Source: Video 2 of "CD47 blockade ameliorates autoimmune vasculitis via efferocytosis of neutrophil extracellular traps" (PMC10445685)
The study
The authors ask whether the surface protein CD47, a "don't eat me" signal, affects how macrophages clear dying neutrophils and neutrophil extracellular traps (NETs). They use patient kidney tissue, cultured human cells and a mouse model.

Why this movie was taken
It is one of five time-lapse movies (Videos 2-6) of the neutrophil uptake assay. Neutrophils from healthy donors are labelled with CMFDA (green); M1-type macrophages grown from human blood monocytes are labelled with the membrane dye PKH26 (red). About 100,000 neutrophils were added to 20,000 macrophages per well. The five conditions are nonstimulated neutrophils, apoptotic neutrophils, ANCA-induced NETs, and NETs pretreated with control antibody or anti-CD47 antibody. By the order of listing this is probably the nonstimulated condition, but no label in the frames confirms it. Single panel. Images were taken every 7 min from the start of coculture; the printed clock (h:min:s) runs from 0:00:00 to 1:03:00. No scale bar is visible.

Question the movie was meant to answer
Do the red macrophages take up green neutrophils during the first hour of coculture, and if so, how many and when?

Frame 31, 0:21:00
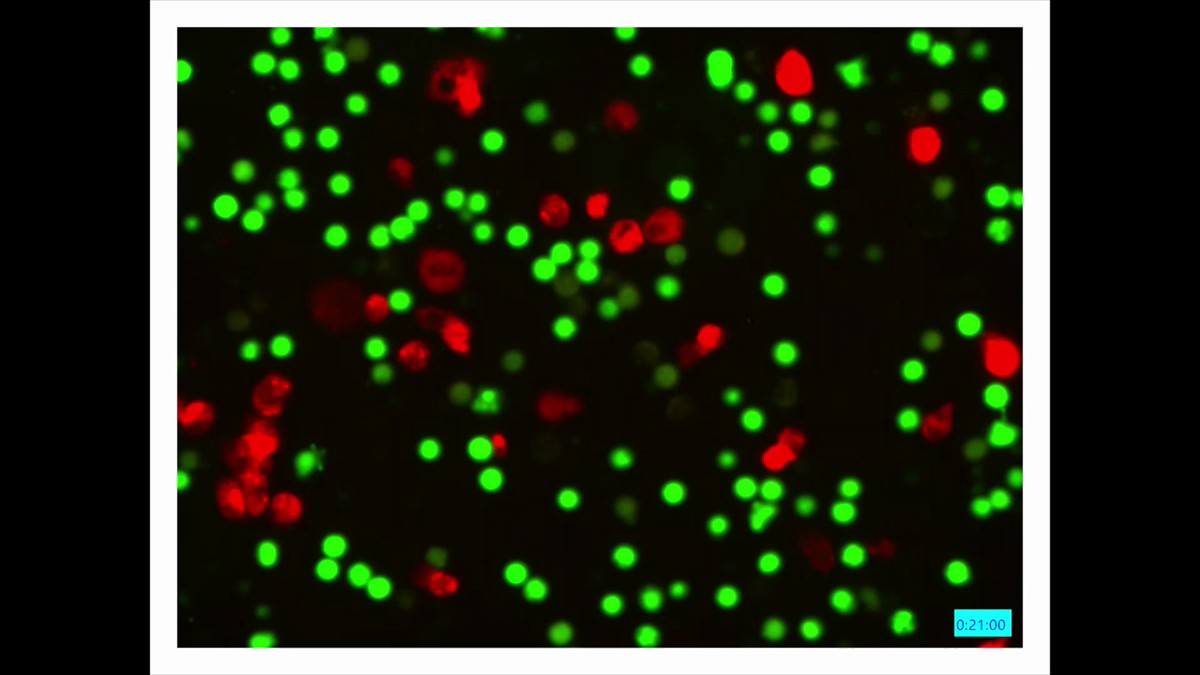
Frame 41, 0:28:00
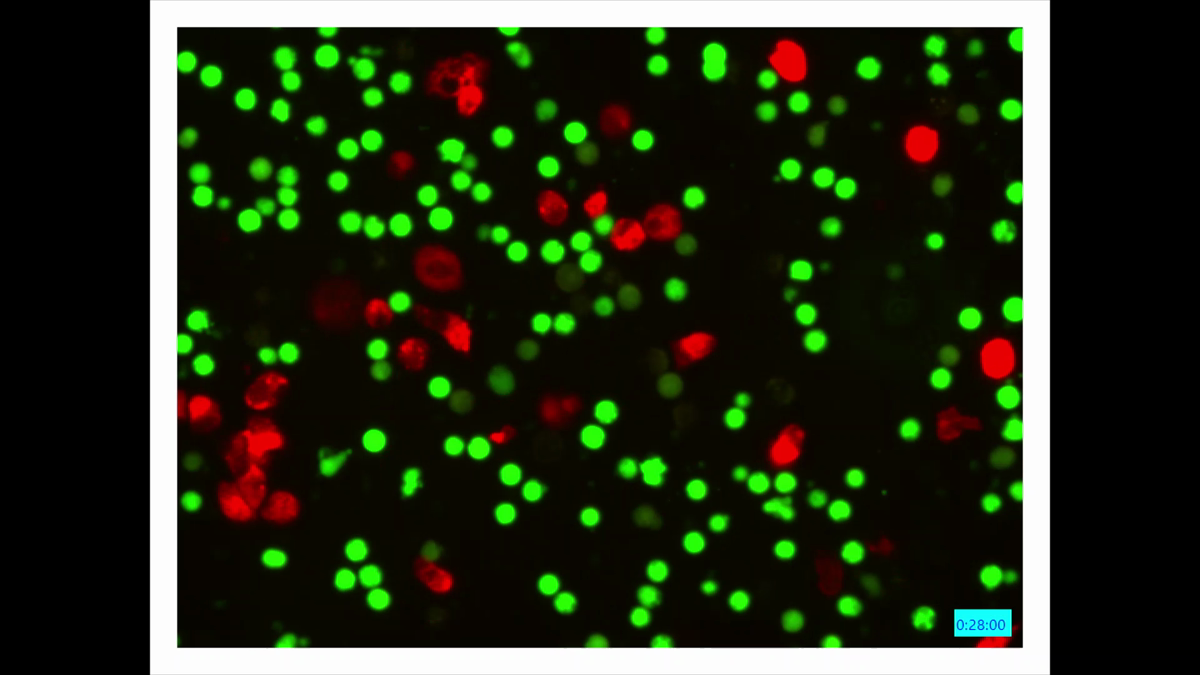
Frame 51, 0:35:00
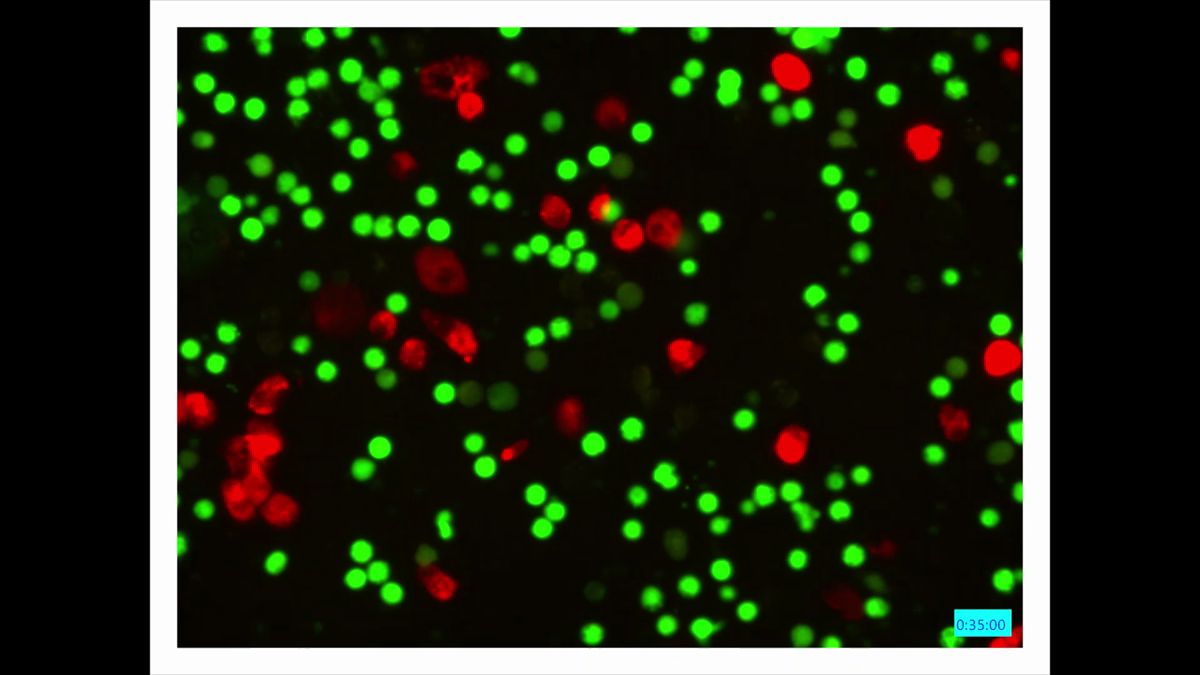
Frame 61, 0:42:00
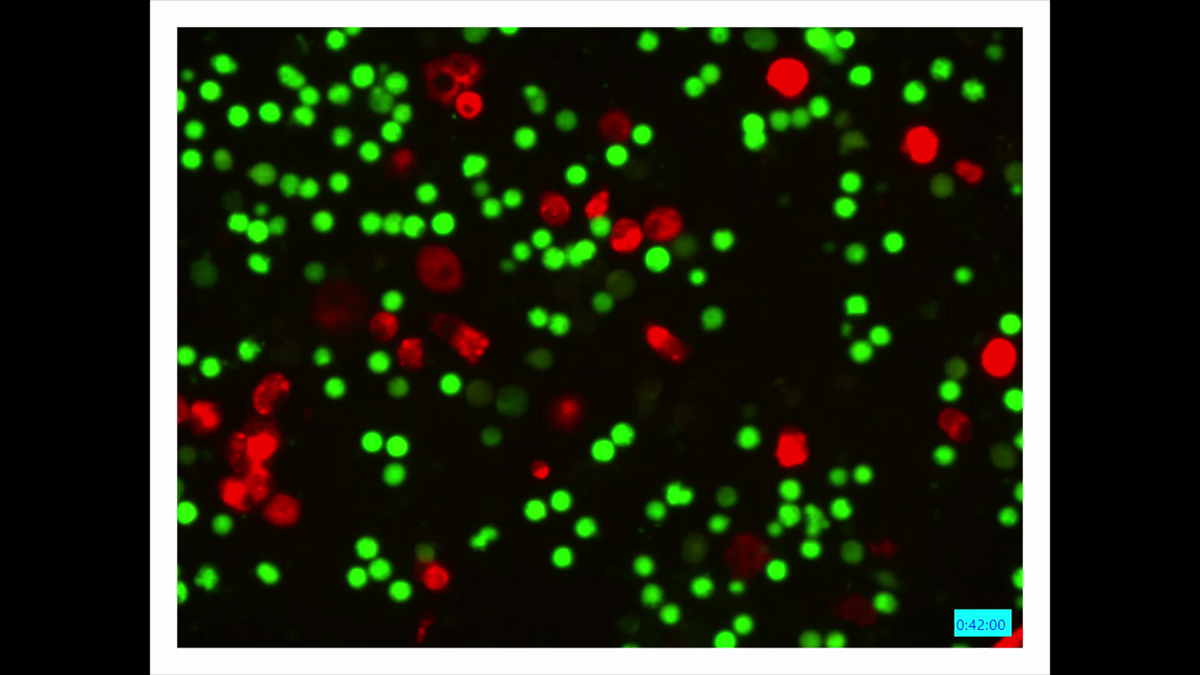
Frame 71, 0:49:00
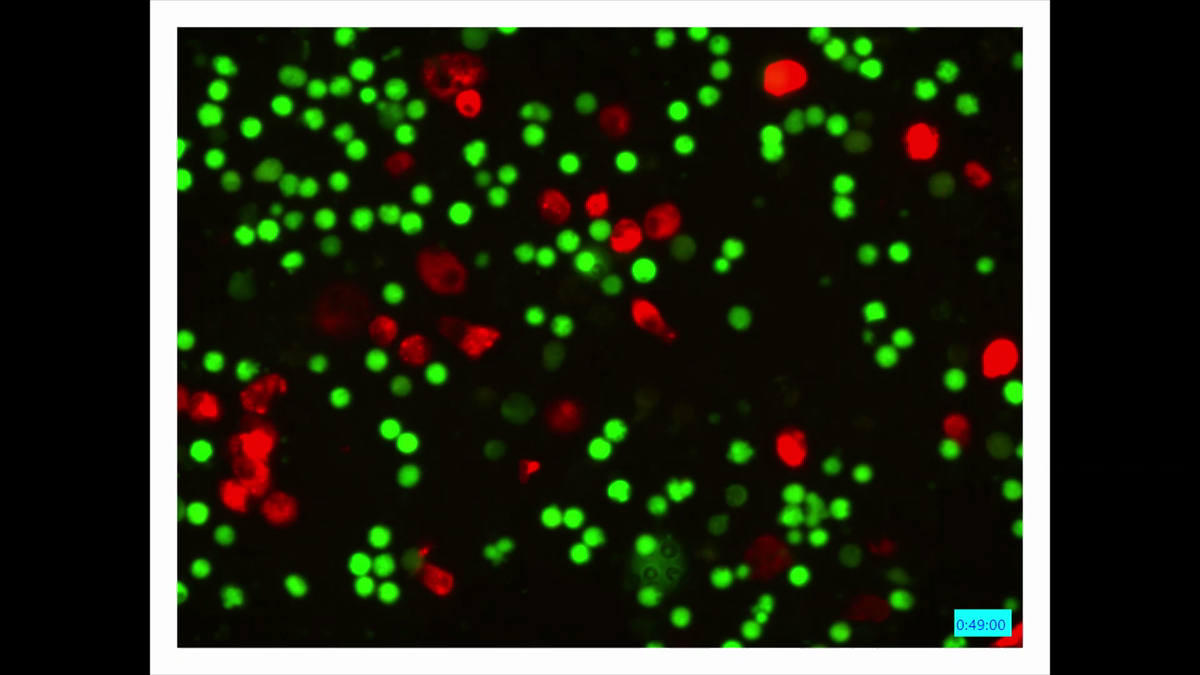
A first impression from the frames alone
Neutrophil failure may begin by 0:21-0:28 and take more than one form. Seen: at 0:21 one neutrophil has a bright core inside a paler, lumpy body; at 0:28 a smooth, pale disc lies close to that place and then widens and dims through 0:49. Another neutrophil in the upper left stays only moderately dim but broadens into a smooth oval by 1:03. Later pale cells instead have ragged edges. This is earlier than my notes' date of 0:42 for the first fading. Known: CMFDA products are retained by intact membranes, so loss with widening fits permeabilisation. Inference: fast lumpy-to-smooth lysis and slow widening could be different death routes, or spreading and lysis. It matters because failing targets sit uneaten in a well that may be the nonstimulated control.

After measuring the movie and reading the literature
Widening neutrophils lose dye to varying degrees
In the untreated control well, one neutrophil turned into a wide pale disc while losing most of its dye and another widened while fading about as much as its neighbours, but the other cells measured fill the range between them, so the two need not be dying in different ways.

No membrane or death marker was imaged, so death routes cannot be tested here. What can be tested is whether a widening neutrophil keeps or loses its dye.

The movie is the paper's nonstimulated well: ten real images, 7 min apart. Both cells that the first reader described are there. Cell A is lumpy with a bright core at 21 min; at 28 min a smooth disc lies 26 px away, then widens and dims. Linking the two is by elimination, since the two close neighbours have another hue. Cell B begins compact and becomes a broad, somewhat angular disc by 63 min.

From 28 to 63 min A's area grew x1.5 while its total dye fell 67%. B's area grew x2.05 while its total fell 29%. All cells fade, so I compared 42-63 min with compact, unsaturated cells: median 0.77, range 0.50-0.91, n=6. A fell to 0.54, with 1 of 6 lower. B fell to 0.80, or 0.73 by automatic centring, near the median. B's edge stayed sharp, which argues against defocus. A third cell of this well widened x1.87 while falling to 0.24, below every compact cell.

So of three widening cells measured in this well, two lost much dye and one did not, at least until its last interval. Leakage in A and intact spreading in B are the likely readings, both inferred. Three results go against a clean contrast. A is low but not outside the compact cells. B fades faster than 47 of 56 cells between 56 and 63 min. There is no usable baseline for A's earliest, largest loss.

The two-route idea does not gain. Across three movies eight usable cells have totals of 0.24, 0.54, 0.54, 0.61, 0.63, 0.72, 0.73-0.80 and 0.86, without a clear gap. One process at different stages fits as well. The pale discs are also not special to this well: three cells followed in Video 5 include two at 0.54 and 0.61. Nor do they date the first dim cell, since dim, mostly olive cells are present from the first image.

The paper counts engulfed cells only. Its supplement shows about 10% TUNEL-positive cells and a SYTOX background in nonstimulated neutrophils. Swollen lytic cells among unstimulated mouse neutrophils and spreading at nearly constant volume are known. What remains is a modest caution: some targets lose dye while uneaten.

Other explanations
1) One continuum or one process at different stages, not two routes: about 50%. For: 42-63 min totals of the eight usable cells run 0.24, 0.54, 0.54, 0.61, 0.63, 0.72, 0.73-0.80, 0.86 with no clear gap between A-like and B-like cells (the 0.63 cell touches a macrophage), and B fades faster at the end. Against: A lost 44% between 21 and 28 min when area grew 25%, while B doubled its area before any clear excess loss.
2) Two separate routes as proposed: about 10%. Against: the continuum and only 1 B-like cell in this well; no death marker.
3) Defocus: under 10% for B (edge width, angular outline); it cannot explain A's falling total, though A's edge is slightly soft.
4) Bleaching and display scaling: explain the field-wide fade, and possibly part of A's, since 1 of 6 compact cells fell to 0.50; they do not explain widening or the 0.24 cell.
5) Identity swap of A at 21-28 min: about 15%; does not affect the 28-63 min loss.
6) Light damage, serum-free medium or labelling damage as cause: untested.
7) Engulfment: no overlap with red seen for A or B.

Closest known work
Nearest: PMC10776763 (opened by passages): unstimulated mouse neutrophils die heterogeneously in culture, shrunken apoptotic cells beside swollen 'puffed' PI+ lytic cells, number peaking at 12 h; GSDME needed. Same: swollen unstimulated cells with lysis. Differs: mouse, hours, PI/annexin.
PMC10418979 (opened by passages): activated human neutrophils spread on glass, diameter x1.55-1.75, volume almost unchanged. Same: widening with contents kept, as inferred for B. Differs: A23187/PMA, seconds.
PMC5423591 (opened by passages): about 4% of unstimulated human neutrophils scored positive at 1-3 h; ionomycin permeabilises within 15 min.
PMC6138659 (opened by passages): PMA NETosis, flattening, rounding and rupture at about 116 min.
PMC5682879 (abstract only): in macrophages, permeability and swelling can be uncoupled from lysis. PMC7132277 could not be opened.
Left as new: only per-cell CMFDA totals in unstimulated cells of this coculture (3 widening cells), no new phenomenon.

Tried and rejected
Watershed tracking 28-56 min: merged neighbours gave impossible gains up to x6.8; not used for fractions. Connected-threshold areas merged B with neighbours at 14, 28, 42-63 min; replaced by sector integration. Count of wide dim discs: 0-1 per image in every movie although such cells are visible, so not evidence of absence. First crops were at wrong coordinates. Screen for smooth widening, 42-63 min, five movies: 5 hits, of which Video 3's is a cell in a moving cluster and was dropped, Video 5's touches a macrophage; the screen recovered B but not A (A had mostly widened before 42 min), so it undercounts. My first draft said A lay outside the compact cells' range; the stricter baseline (1 of 6 lower) made me withdraw that.

